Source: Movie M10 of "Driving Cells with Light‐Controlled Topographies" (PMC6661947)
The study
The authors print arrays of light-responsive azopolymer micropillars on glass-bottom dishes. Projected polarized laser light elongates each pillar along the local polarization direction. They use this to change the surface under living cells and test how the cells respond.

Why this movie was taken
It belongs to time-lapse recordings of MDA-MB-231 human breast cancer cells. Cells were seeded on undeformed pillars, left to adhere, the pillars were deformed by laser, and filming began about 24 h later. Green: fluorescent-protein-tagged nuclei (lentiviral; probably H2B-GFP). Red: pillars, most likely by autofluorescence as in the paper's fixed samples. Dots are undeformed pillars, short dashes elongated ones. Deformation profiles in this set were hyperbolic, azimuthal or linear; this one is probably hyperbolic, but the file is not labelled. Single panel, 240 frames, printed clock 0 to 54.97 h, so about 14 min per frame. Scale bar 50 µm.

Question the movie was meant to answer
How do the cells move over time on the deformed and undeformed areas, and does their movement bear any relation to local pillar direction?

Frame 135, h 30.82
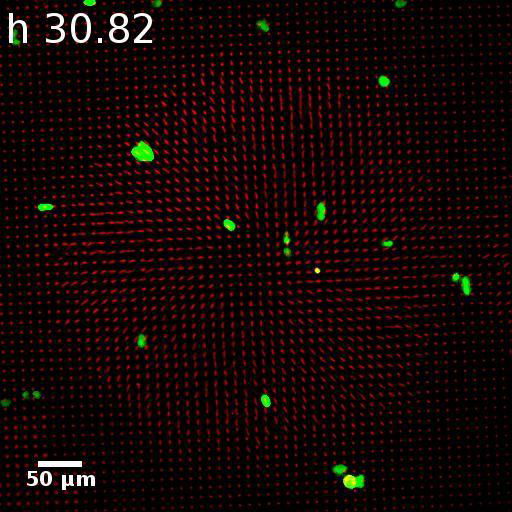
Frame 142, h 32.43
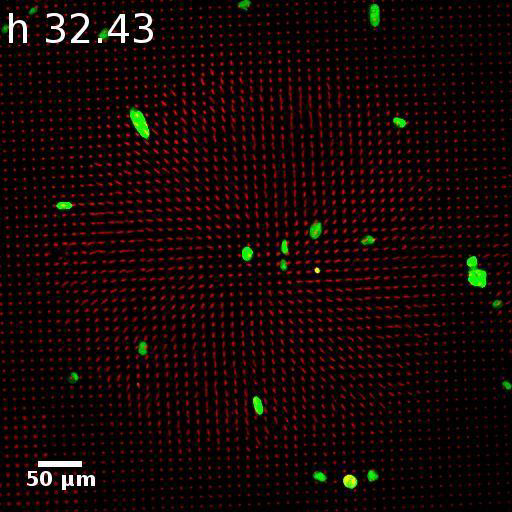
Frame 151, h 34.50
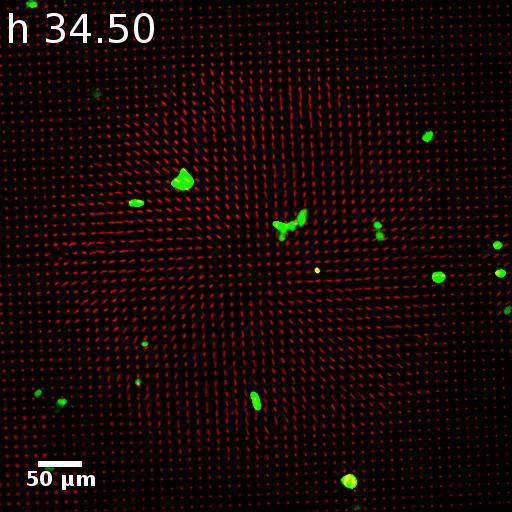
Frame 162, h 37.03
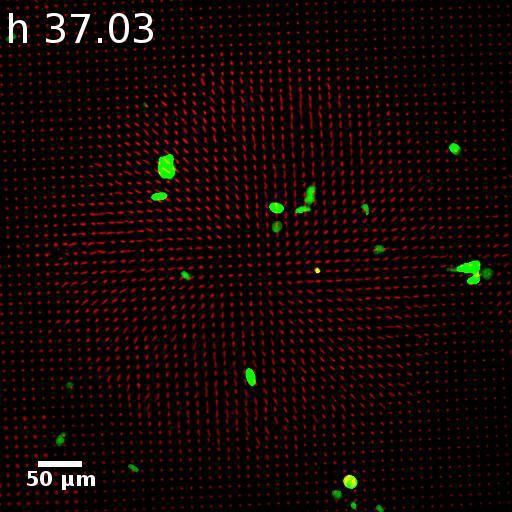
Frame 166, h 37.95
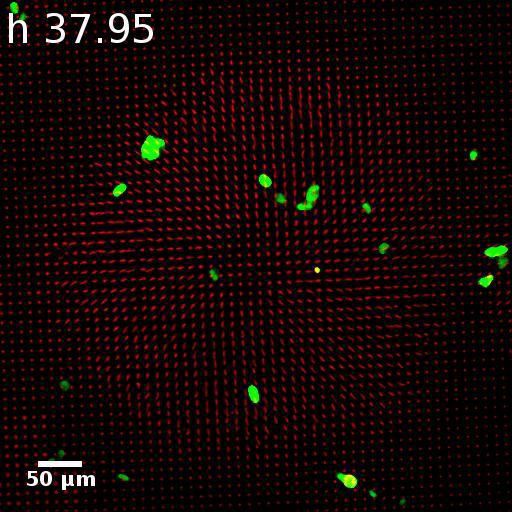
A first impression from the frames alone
One cell shuttles in nearly the same lane for about 25 h, including after leaving the patterned area. Frames: from about h 30 to h 55 this nucleus repeatedly travels between the round pillars outside the left rim and the inner patch. Its excursions span about 170 µm. In most sampled frames it stays within about one or two pillar rows (by eye, 10 to 15 µm); the exceptions are its innermost turns near h 37 to 38 and h 48.5. It steps onto round pillars near h 31 and h 44 and both times returns into the same lane, its nucleus still parallel to it. Contact guidance sets an axis, but every parallel row on the patch is an equally good track, and round pillars give no axis. Inference: the cell may follow its own earlier path (deposited matrix, membrane remnants or remodelled serum protein on the pillars), or keep an internal axis for hours. Footprint-guided oscillation is known in other cell types. I cannot tell it here from stiff one-dimensional guidance.

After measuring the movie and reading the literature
One cancer cell shuttles along a narrow lane
For about 25 hours one breast cancer cell ran back and forth in a lane about 190 µm long, staying within one pillar row of its centre in 89% of frames; its own unusually straight steering on elongated pillars can account for the narrowness, and no trail-following was detected in this cell or in the pooled cells of four movies, though one re-entry into the lane stays unexplained.

What would decide between a trail and guidance, matrix staining or digestion between trips, cannot be run on this movie, and this cell makes only 2-4 usable reversals. The verdict on trails therefore rests on pooled cells and on what the cell's own steps allow.

The shuttling is real. One daughter of the division near the left rim can be followed to the end of the movie, with one weak link at a very fast move in frames 214-216. From frame 130 it covers 188 µm end to end and 870 µm of travel, within one pillar row of its centre line in 89% of frames. Similar but less extreme tracks appear in all three other movies opened and in a second cell here. The pattern is radial, not hyperbolic.

Trail-following is not supported. If cells used trails, the way back from a turn should lean to the same side as the way out. Pooled over four movies the correlation is 0.00 at 20 µm (n=511) and 0.07 at 30 µm (n=344), both compatible with zero; artificially retraced tracks give 0.2-0.6. On its first inward trip this cell came back 16 µm off its outbound line at x=120.

Its own sideways moves with signs shuffled spread no more and no less than the real ones, so low sideways noise is enough. But walkers built from other cells' steps spread far wider (P<0.003): average guidance does not suffice. This cell steers straighter, 7-11° from the pillars against 12-19°, for reasons not seen. Two further points go against a simple account. It holds horizontal better than it follows the tilted pillars, and 1 of 2 returns to the lane (frames 168-172) crosses the local direction.

The turns are mostly unexplained. Two of seven occur beside a giant nucleus, which looks like the known reversal after collision on lines, but time-shifting the giant does as well in 11 of 101 cases. In general, cells reversed in 49 of 174 cases with a neighbour ahead and 163 of 990 without, a modest effect that tracking errors could inflate.

The trips onto round pillars reach only 26 and 43 µm past the rim, so the body may still hold elongated pillars (inference).

The source paper reports alignment of tracks (Figure 2e,f), not repeated trips. Footprint-driven oscillation is known in other cells. This is a striking single example of guided shuttling, with a small unexplained remainder.

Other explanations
1. Own-footprint following (about 12%). For: crossings at x=80 lie within 11 µm (SD 3.0, 13 crossings); 2 of 2 off-lane excursions end back at y about 205; y displacement levels off at 7-10 µm after 2 h; sideways offset shrinks over the next 2-4 h (slope -0.76), which a bounded record also tends to give. Against: sideways deviation on the way out and back is uncorrelated in pooled cells (20 µm: r=0.00, CI -0.10 to 0.10, n=511; 30 µm: 0.07, CI -0.05 to 0.20, n=344), while artificially retraced tracks give 0.21-0.32 and 0.42-0.60. M8 and M9 alone reach 0.20 and 0.36 at 40 µm (n=77, 37), unadjusted; pooled 0.06, CI -0.09 to 0.20, n=239. For this cell only 2-4 reversals qualify, too few to test. A trail in one cell is therefore not excluded.
2. A better pillar row or the edge of the elongated block (about 13%). For: an earlier cell crossed the corridor, and a nucleus was there at frames 64-70 and 89-112 before the division; a nucleus, taken to be the sister, left along it at 121-126. Cannot be separated from footprint, since earlier visits also condition the lane.
3. Square lattice as axis (low): off-patch steps of other cells in this movie show no lattice preference (cos4 0.04, 0.03, -0.02; n=712, 358, 79).
4. Identity swap or drift (about 3%).

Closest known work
Nearest: PMC8257581 (Nat Commun 2021; opened): isolated MDCK, Caco2 and RPE1 cells on fibronectin lines oscillate, turn at the edge of visited ground, and leave footprints including fibronectin and laminin. Same: long shuttling in one dimension. Differs: isolated cells on printed lines there; here many tracks, neighbours, and no retracing detected.
PMC3773336 (Biol Open 2013; opened): neural crest cells on lines slow, reverse and speed away after collision. Similar in appearance to the 2 turns near the giant; here contact is not imaged.
PMC12392504 (opened): models MDA-MB-231 hopping repeatedly between two adhesive squares, and staying put on rectangles. Same cell line; differs in imposed adhesive edges.
PMC10431708 (abstract only): cancer cells steered by fibroblast membrane tracks.
Left as new: only the example itself, a 25 h narrow shuttle by one MDA-MB-231 cell on a pillar field without printed edges.

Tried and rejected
Giant neighbour as the cause of the turns: first favoured, now narrowed, since only 2 of 7 turns are near it and 11 of 101 time shifts do as well. Walkers with other cells' deviations: the lane cell is clearly narrower, which goes against plain average guidance. Own-step sign-flip null: not unusual. Return-to-start statistic in that run gave P 0.001 (0.008 with 16-frame blocks) because the last y equals the first; noticed after the fact and depends on where the movie ends, so not relied on, but it does go against my reading. Out/back correlation at 10-40 µm: no pooled signal. An automatic track jumped to the giant at frame 215 and was corrected by a size and position gate. Boosted green showed no cell outline. Matrix staining, trail imaging and digestion between trips cannot be done on this file.

